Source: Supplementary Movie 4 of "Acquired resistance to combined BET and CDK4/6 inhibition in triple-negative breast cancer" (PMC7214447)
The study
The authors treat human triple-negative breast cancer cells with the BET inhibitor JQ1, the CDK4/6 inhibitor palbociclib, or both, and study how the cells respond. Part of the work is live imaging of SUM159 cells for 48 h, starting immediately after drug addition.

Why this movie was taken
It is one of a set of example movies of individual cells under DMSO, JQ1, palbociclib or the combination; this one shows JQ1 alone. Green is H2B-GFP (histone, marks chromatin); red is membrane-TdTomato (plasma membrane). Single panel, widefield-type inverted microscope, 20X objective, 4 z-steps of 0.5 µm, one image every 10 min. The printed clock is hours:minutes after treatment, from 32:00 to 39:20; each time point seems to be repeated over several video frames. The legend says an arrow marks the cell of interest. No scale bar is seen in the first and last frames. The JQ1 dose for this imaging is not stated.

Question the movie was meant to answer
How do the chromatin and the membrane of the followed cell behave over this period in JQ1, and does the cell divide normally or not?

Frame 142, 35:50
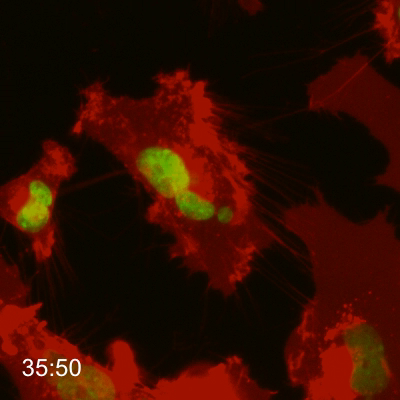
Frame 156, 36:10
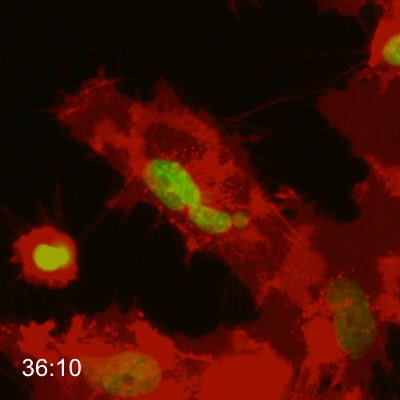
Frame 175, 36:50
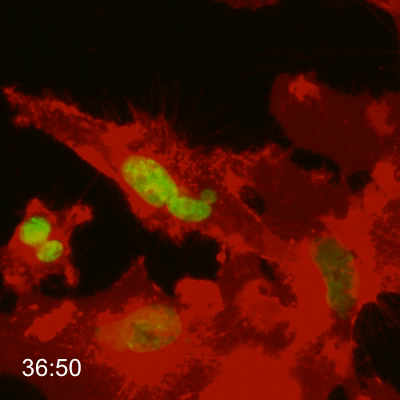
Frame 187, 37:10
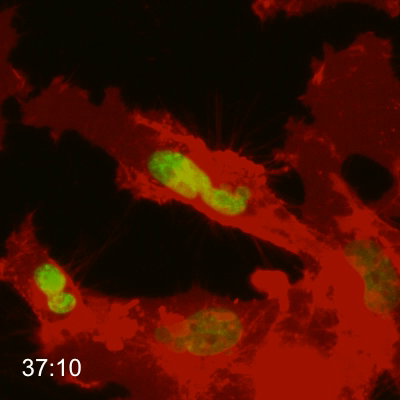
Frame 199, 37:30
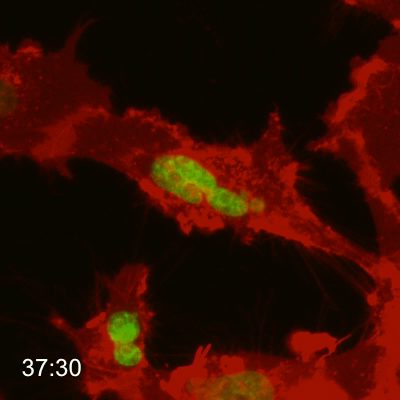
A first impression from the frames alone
A peanut-shaped nucleus becomes two almost separate round bodies during a contraction, without recognisable mitosis. Seen: the nucleus is a C or peanut with a broad waist up to 36:00. The cell rounds at 36:10 and is round again at 36:40, with a dumbbell of bright H2B at 36:20-36:40. From 36:50 it holds two unequal, mottled discs that only abut, and this lasts to 37:50. My notes called these the same two lobes, but the waist looks much tighter afterwards. Inference: cortical contraction may have pinched a lobed interphase nucleus toward fission, making a binucleate-looking cell without chromosome segregation. Alternatives are a quick mitosis with failed cytokinesis (the rounded phase lasts about as long as the DMSO example's division), or a lobed nucleus turned to a better viewing angle.

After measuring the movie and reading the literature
Lobed nucleus narrows as cell rounds, stays joined
In one JQ1-treated breast cancer cell, an already two-lobed nucleus becomes a tighter dumbbell when the cell briefly rounds up, with no visible sign of division, and the lobes still appear joined by chromatin at the resolution of the movie.

What cannot be tested here comes first: whether the nuclear bridge is truly continuous, what stage the cell is in, and what force acts. There is no envelope, cell-cycle or actin marker, and no raw z-stack. Everything rests on one cell and one event.

The first reader saw a small cell beside the arrowed one whose peanut nucleus seemed to become two round bodies during a contraction without mitosis. The sequence is real: peanut until 36:00, cell rounded at 36:10 and 36:40, dumbbell between, two unequal mottled lobes from 36:50.

Its history makes it more ordinary. At 32:00-32:50 two small nuclei lie side by side, each under half the area of the neighbour about to divide, and their cells part between 33:50 and 34:20. They look like newborn sisters (inference). The left nucleus is already a horseshoe by 32:30, with a neck no wider than at 37:00-37:40. The cell also contracted at 34:40-34:50, when the nucleus became compact, made no dumbbell and came out as one peanut. A second mitosis four hours later is very unlikely, and no plate or anaphase is seen.

The waist is 15-19 px before, 7.8 px at 36:50, and 13-16 px at 37:00-37:40; relative to the smaller lobe it goes from 0.59-0.89 to 0.30 and then 0.50-0.59. Most of the extreme narrowing reverses, but a smaller one lasts. The lobes stay connected at 120-148 grey levels, against 50-61 for adjacent sister nuclei and 17-32 for a detached micronucleus. Against my reading, 36:50 and 37:30 fall slightly below the earlier 131 (35:30) and well below 165 (36:00), and at a stricter threshold the 36:50 neck is one pixel wide. A thin gap hidden by blur is possible.

I read this as a lobed interphase nucleus squeezed and turned as its cell rounds and respreads, about 75% likely. Absence of mitosis is well supported; fission is not; contraction as the cause is untested.

The paper does not mention this cell. Fig. 5 and its text report lobed and multinucleate daughters after faulty segregation, shown in movie 2, a plausible origin of the lobing. Contractility-driven nuclear deformation and fragmentation in interphase is published (PMC5527285). None of the five other movies showed the same event on sparse sheets. What is left as new is one example, of low interest: a caution that brief rounding with bright H2B need not be a division.

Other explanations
1) Quick mitosis with failed cytokinesis: about 4%. For: rounded, bright H2B for about 40 min. Against: the cell is probably only 4-5 h old; no doubling of area; no plate or anaphase; mottling at 36:30; unequal joined products; an earlier rounding without division. Clipping and 10-min sampling prevent full exclusion.
2) Pure change of viewing angle: about 12%. For: the nucleus turns strongly; necks at 32:30-33:00 (10.7-11.8 px) are no wider than at 37:00-37:40 (13-16 px). Against: ratio 0.30 at 36:50 and 0.50-0.59 afterwards, against 0.59-0.89 before.
3) True contraction-driven fission: about 8%. For: neck 1.0 px at threshold 120 at 36:50 and 2.5 at 37:30; lower waist mass. Against: link 120-148 versus 17-61 for separate bodies; neck back to 12.8-16.2 px at threshold 100. Blur could bridge a thin gap between touching lobes.
4) Display artefact as the whole cause: about 1%. Clipping makes the rounded nucleus look solid, but the outline change is present at thresholds 80, 100 and 120.

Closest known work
Nearest opened: PMC5527285: excess actomyosin contractility deforms and fragments cancer nuclei, also in interphase without mitosis (after ROCK inhibitor washout), most extruded chromatin remaining connected. Same: interphase, chromatin largely connected. Differs: myosin phosphatase loss and envelope markers there; JQ1 and no force data here. Left as new: only one example of a pre-lobed nucleus becoming a tighter dumbbell during brief rounding.
PMC12863304 (opened): paclitaxel deforms interphase nuclei via the cytoskeleton; separate small nuclei arose only after division. Differs: drug, cells.
PMC10858565 (opened): amitosis-like binary fission in tumour cells that do not round; here the cell rounds and does not divide.
PMC11394378 (opened): amitosis by budding in polyploid giant cells; here the cell is small.
PMC7214447 (source, opened): lobed or multinucleate daughters after faulty mitosis, a likely origin of the lobing.
Search only, not opened: PMC516025, PMC9443471.

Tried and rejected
Automatic distance-map saddle search was unstable, locking onto texture or the sister nucleus; replaced by an axis width profile and seeded neck/link measures. At 32:30 and 32:40 the sister nucleus touches, so those necks are less secure than 32:50 and 33:00. Red footprint isolated at only a few time points. Total H2B rejected as a DNA measure because green clips. 37:50 and 38:00 waists dropped because the clock overlay cuts the mask (ratio 0.05 at 38:00). Arrowed nucleus as a fluctuation reference: ratio mostly 0.6-0.7, but some time points measured the micronucleus joint instead, so it was not used. My first wording that continuity is no lower afterwards was too strong: 36:50 (120) and 37:30 (127) are below 35:30 (131) and well below 36:00 (165). Literature searches gave no direct match, titles and abstracts only.

